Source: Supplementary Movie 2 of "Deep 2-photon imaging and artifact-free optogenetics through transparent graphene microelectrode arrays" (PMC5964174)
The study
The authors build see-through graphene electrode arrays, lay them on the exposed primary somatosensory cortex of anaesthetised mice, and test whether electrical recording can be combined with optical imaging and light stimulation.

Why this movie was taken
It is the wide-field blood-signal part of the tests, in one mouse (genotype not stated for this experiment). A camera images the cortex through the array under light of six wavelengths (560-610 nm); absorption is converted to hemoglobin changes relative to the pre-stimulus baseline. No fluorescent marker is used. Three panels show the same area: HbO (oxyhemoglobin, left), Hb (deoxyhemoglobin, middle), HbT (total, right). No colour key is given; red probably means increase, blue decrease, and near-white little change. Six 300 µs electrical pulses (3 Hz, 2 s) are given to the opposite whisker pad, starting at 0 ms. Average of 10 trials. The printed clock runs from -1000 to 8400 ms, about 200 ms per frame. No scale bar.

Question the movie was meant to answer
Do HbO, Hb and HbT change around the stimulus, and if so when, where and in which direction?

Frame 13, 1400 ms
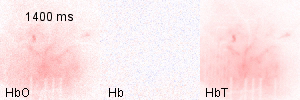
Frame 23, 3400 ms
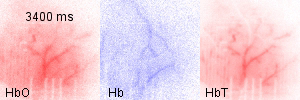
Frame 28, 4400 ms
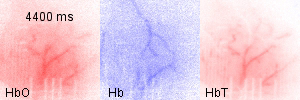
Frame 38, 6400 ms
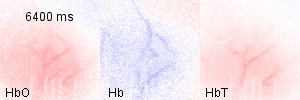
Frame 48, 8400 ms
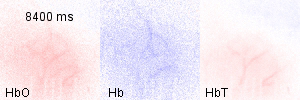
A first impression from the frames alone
A flank vessel is recruited late, then lengthens outward and holds its extra blood while the early vessels fade. Seen: this vessel is not distinct at 1400 ms, when the central tree and small upper vessels already are. It becomes clear from about 2200 ms. By 5000-6400 ms it can be followed further out of the patch as a thin straight line, and it is still among the sharpest HbT features at 8400 ms. The notes do not treat it separately from the main tree. Inference: dilation may have spread slowly upstream along a feeding arteriole, or this may be a late-filling vein or a region with slower vasodilator signals. Fading of the surrounding tissue could also unmask a constant vessel, so raw time courses are needed.

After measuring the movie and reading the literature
Late surface vessel is timed like the trunk
After whisker-pad stimulation in one mouse, a thin surface vessel at the edge of the responding patch gained blood about as late as the main vessel trunk and lost it somewhat more slowly than some neighbours; it became visible outward mainly between 1.4 and 3.4 s and did not keep growing at 5-6.4 s.

The tests that would settle the biology, artery or vein, flow direction and diameter, cannot be run on this movie. Nor can repetition: it is one mouse, and neither of the two other movies carries a hemoglobin signal.

The vessel itself is real. It is a ridge in HbT and HbO, and the same path shifted sideways is nearly empty. All 7 HbT-bright vessels measured, this one included, lack a vessel-shaped Hb fall, whereas both veins measured have one. It is therefore most likely an arteriole, by inference.

Its lateness is ordinary. With nearby tissue subtracted, it half-rises at 1.96 s, against 1.92 s in the central trunk, with overlapping intervals in 4 of 4 background choices. It trails the right branch clearly in only 2 of 4. It is late against the small comma vessel (0.84 s). Raw HbT lags adjacent tissue by more than 50 ms in 20 of 25 vessel segments; the exceptions include all 3 segments of the early upper vessels. These lags are mostly below one frame.

The lengthening is partly confirmed, but not at the time described. Visible length grows from 14-58% at 1.4 s to 85-100% at 3.4 s. None of 35 outer positions peaks at or after 5 s. I first attributed the later appearance to fading tissue; that failed, because outer contrast relative to tissue does not rise between 3.6-4.6 and 5-6.4 s in any of 4 backgrounds. The outer end does follow the inner by 0.50-0.68 s in 4 of 4 backgrounds, or 0.44 s by regression. Yet only about half to four-fifths of steps go outward, and two of four rank correlations do not reach significance. The outer part is also dimmer, so it becomes visible later. The vessel forks and is broadest at its inner end, so outward need not mean upstream.

The vessel keeps 0.51 of peak contrast at about 8 s. That exceeds the right branch (0.33) in 4 of 4 backgrounds, but overlaps the trunk (0.42) in 4 of 4. Surrounding HbT persists across the same region, and the outer part retains less than the inner.

Fig. 7f-h displays the event; the paper's trace is a regional average, and no supplementary figure covers this experiment. Spread of HbT along pial arteries is known, as are unequal onsets. What remains is one more example in one animal, with a modest difference in recovery whose cause is untested.

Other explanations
1) Fading tissue unmasks a constant vessel (about 5% as the full account): came out AGAINST. Absolute contrast grows while tissue rises, and outer contrast/tissue does not rise from 3.6-4.6 to 5-6.4 s in 4 of 4 backgrounds (0.39 to 0.34, 0.54 to 0.47, 0.35 to 0.35, 0.50 to 0.40). For: the inner part's ratio rises in 4 of 4 (for example 0.36 to 0.40; one is only 0.35 to 0.36), so fading tissue may sharpen the inner vessel late. 2) Genuine slow upstream dilation along a feeding arteriole, as the first reader inferred (about 25%, overlaps the best reading): for, end-to-end delay in 4 of 4 backgrounds; against, uneven steps, fork geometry, no flow direction. 3) Outer part simply dimmer, crossing visibility later (about 50% as a contributor): outer peak about 10 counts, inner about 25; against as the whole account, own-peak half-rise still differs. 4) Late-filling vein (about 5%): against, no Hb fall, HbT gain present; 2 of 2 veins show the opposite. 5) Longer-lasting local dilator signal or slow regional recovery (about 50% as a contributor to persistence): raw HbT persists regionally, and the paper puts the largest LFP at lower right. 6) Array or optical artefact (about 5%): wires carry false contrast and probably spoil the inner end and the dip near 20 px; the shifted-path control is nearly empty.

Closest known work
PMC7481125 (opened): nearest. Awake mice, whisker stimulus; HbT spreads from arteriole to upstream pial artery at about 1.6 mm/s (four mice), diameter at 1.15 mm/s; earlier HbT reports to 2.4 mm/s. Same: wide-field HbT along pial arteries, delay of about half a second per mm. Differs: it identifies direction and measures diameter. PMC8270975 (opened): dilation onsets vary among vessel arbors in mouse somatosensory cortex; pial vessels may integrate several penetrating arterioles. Same: unequal onsets; differs: two-photon diameter. PMC3018836 and PMC4309064: attempted, not in the open collection, not read. Left as new: only one more example, plus slower tissue-subtracted recovery in one flank vessel than in the right branch.

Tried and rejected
My own earlier explanation, that late lengthening is unmasking by fading tissue, was tested and dropped for the outer vessel. My earlier statement that the whole arterial tree lags tissue was too wide: 20 of 25 segments, and the early vessels do not. Full length by 2.2-2.6 s was background- and threshold-dependent; now stated as mostly by 3.4 s. Automatic registration to the Movie 3 photograph failed (correlation 0.17-0.18); identity uses wires and Fig. 7a. The segment at 18-24 px is unreliable (half-rise 1.8-7.9 s by background). Outermost raw half-rise of 2.26 s rejected, tissue there gives 2.23 s. The shift check returned exactly zero on binned frames and is weak. The last part of a check (visible length and outer ratio) used the wrong vessel and panel and was replaced by a check. From path 39 px on, background samples approach the panel edge.

